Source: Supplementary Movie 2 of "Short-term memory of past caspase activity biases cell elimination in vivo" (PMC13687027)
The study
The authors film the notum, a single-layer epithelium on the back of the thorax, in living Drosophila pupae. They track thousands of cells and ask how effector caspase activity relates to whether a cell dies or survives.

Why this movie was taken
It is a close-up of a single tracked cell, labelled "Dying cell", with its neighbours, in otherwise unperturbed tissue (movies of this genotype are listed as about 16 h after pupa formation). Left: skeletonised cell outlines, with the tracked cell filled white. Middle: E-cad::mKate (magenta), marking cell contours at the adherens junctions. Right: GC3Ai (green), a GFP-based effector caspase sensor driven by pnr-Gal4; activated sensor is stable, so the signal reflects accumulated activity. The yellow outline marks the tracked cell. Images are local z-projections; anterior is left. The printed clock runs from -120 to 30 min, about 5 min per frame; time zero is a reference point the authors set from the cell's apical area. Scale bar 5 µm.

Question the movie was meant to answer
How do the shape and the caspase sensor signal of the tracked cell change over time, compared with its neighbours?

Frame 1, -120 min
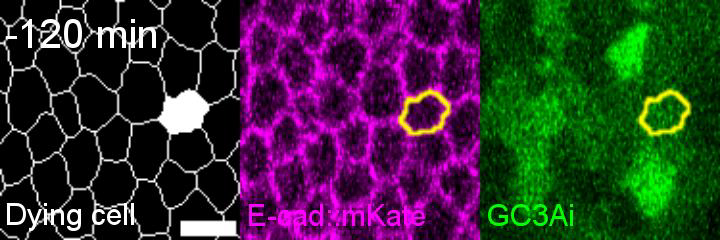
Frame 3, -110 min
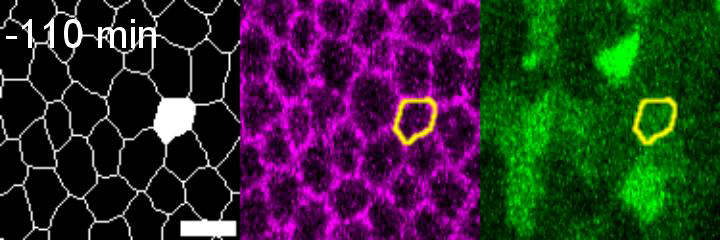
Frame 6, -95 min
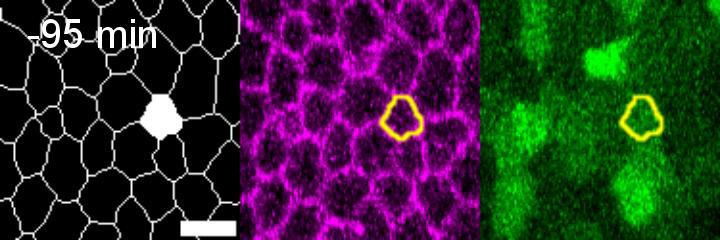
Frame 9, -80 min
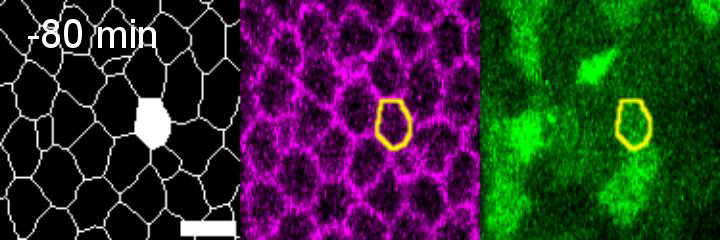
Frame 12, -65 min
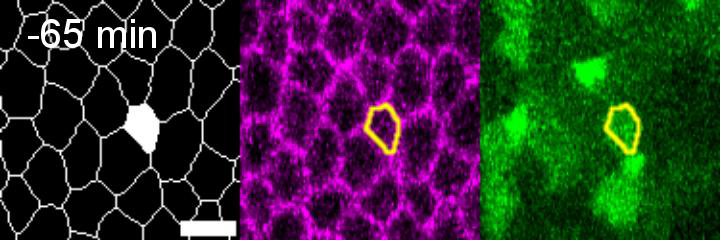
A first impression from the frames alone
A cell with earlier and at least comparable caspase signal survives while the later one dies, even when their apical areas roughly match. Seen: the broad cell is bright from -120 min and keeps an open polygonal apex to 30 min. The tracked cell starts within the range of the cells it touches and is gone by 25 min. Around -25 min both traced apices are about 11 µm², yet the broad cell is brighter. Inference: neither accumulated signal nor apical size at that moment is enough to predict fate here. Candidates include activation history (an old episode already ended), different sensitivity to the same activity, or protection by neighbours. Uneven pnr-Gal4 expression, or remains of the extruded neighbour lying beside this cell, could inflate its signal.

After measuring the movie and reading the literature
Bright old caspase signal need not mean death
In this one pair of fly skin cells, a cell that already carried a strong caspase signal stayed in the tissue while a nearby cell of similar size died as its weaker signal rose to the same level, an example of what the source paper already reports for thousands of cells; most other bright cells whose end is visible here did die.

First, what stands against a broad reading. This is one pair of cells. At -120 min, 5 of 19 measurable cells were brighter than the tracked cell: 1 survived (the broad cell), 2 shrank and vanished, and 2 reached the crop edge. Most bright cells with a visible end died, so the movie shows that a high level is not sufficient for death, not that level is irrelevant.

In the notum, caspases often switch on in cells that do not die. GC3Ai stays bright once cleaved, so its level reports accumulated activity and its slope reports current activity. The broad cell is twice as bright as the tracked cell at -120 min (208 v 105) and stays flat near 193 to +30 min. The tracked cell climbs to 203 at time zero and is gone by +25. At -25 min the apices are about 10 and 11.7 µm² and the broad cell is brighter. The traces cross at -5 to 0 min, so at onset the dying cell is marginally ahead. Slopes differ sharply: +0.78 per min against zero.

The first reader asked for longer tracking. Movie 2 is an 18-pixel crop of Movie 1 (correlation 0.95). A bright spot continues there to +240 min with no jump above one pixel, while three other bright cells, including the dying one, gave tracks that jumped 4-8 times. However, 22 of 24 seeds placed beside the spot drifted onto it, so cell identity is likely rather than proved. Across Movie 1, 58 of 139 bright spots stayed continuous for 200 min, but only 5 of 48 in the posterior band. Failed tracks are not all deaths.

The simplest account is that the broad cell carries the record of an earlier, survived episode while the tracked cell is activating caspase now. That history is inferred. Debris is excluded because the cell was bright before its neighbour vanished. Uneven driver expression is unlikely, since hid knockdown nearly removes strong posterior signal (one movie). Protection by dying neighbours was not measured.

The general result is the source paper's own: level predicts death poorly (Tjur R² 0.016), the derivative better (0.301). The first cell to die has the highest level in 52% of 1,130 groups and the highest rate in 77%. The first figure also shows that level carries information, in line with the counts here. In HeLa cells, 5 of 33 discordant sister pairs had the brighter survivor. What is left is one clear illustration, so I score it low.

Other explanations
1) Protection by ERK from dying neighbours. For: a cell touching the broad cell vanishes at -70 to -65, and the source says extruding cells protect neighbours for about 1 h. Against: its signal is flat before and after, with no inflection. No ERK reporter, so untested. 0.2 as contributor, 0.1 as main cause.
2) Uneven Gal4 or sensor expression. Against: hid RNAi nearly removes such bright signals (one movie, contrast may differ); no Gal4-activity correlation in 22 extruding cells. Neither normalises this cell. 0.1.
3) Debris of the extruded neighbour. Against: 208 at -120 min, before that loss, and signal fills the polygon. 0.02.
4) Broad cell is dying slowly or later. Against: bright spot to +240. For: it dims after +255, and identity is not proved. 0.1 before +240.
5) Higher resistance at equal instantaneous activity: untested, because activities differed.

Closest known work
Nearest: PMC13687027 (opened, source): same tissue, sensor and movie; states and plots the general result on 15,568 cells. Left as new: only that this particular pair shows it, and the match of Movie 2 to Movie 1.
PMC9942801 (opened, matching passages): HeLa, GC3AI; in 5 of 33 sister pairs with opposite fates the survivor had more caspase signal; rate, peak and total did not accurately predict fate. Differs: cultured cells, induced caspase-3, and rate predicted poorly.
PMC4865370 (opened for 'notum/thorax' only; abstract): survival of caspase-3 activation is widespread in flies; lineage reporter, no live levels beside a dying cell.
PMC7664998 (abstract only): surviving caspase activation in wing discs.
The ERK-feedback paper cited as ref 40 was not found and not read.

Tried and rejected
Saturation: rejected for the broad cell in Movie 2 (at most 2%); present in Movie 1's grey panel, so its Measured panel was used. Bleaching or drift: crop median falls 77 to 65 while the tracked cell rises. Debris: rejected by timing. 'Level is unrelated to death in this crop': rejected, 2-3 of the brighter cells with a visible end died. Reverse tracking as proof of identity: withdrawn after 22 of 24 neighbouring seeds were captured. Tracks of two other bright cells jumped and were not used as survivors. Tracking-panel colours too blurred at 3-4 px per cell.

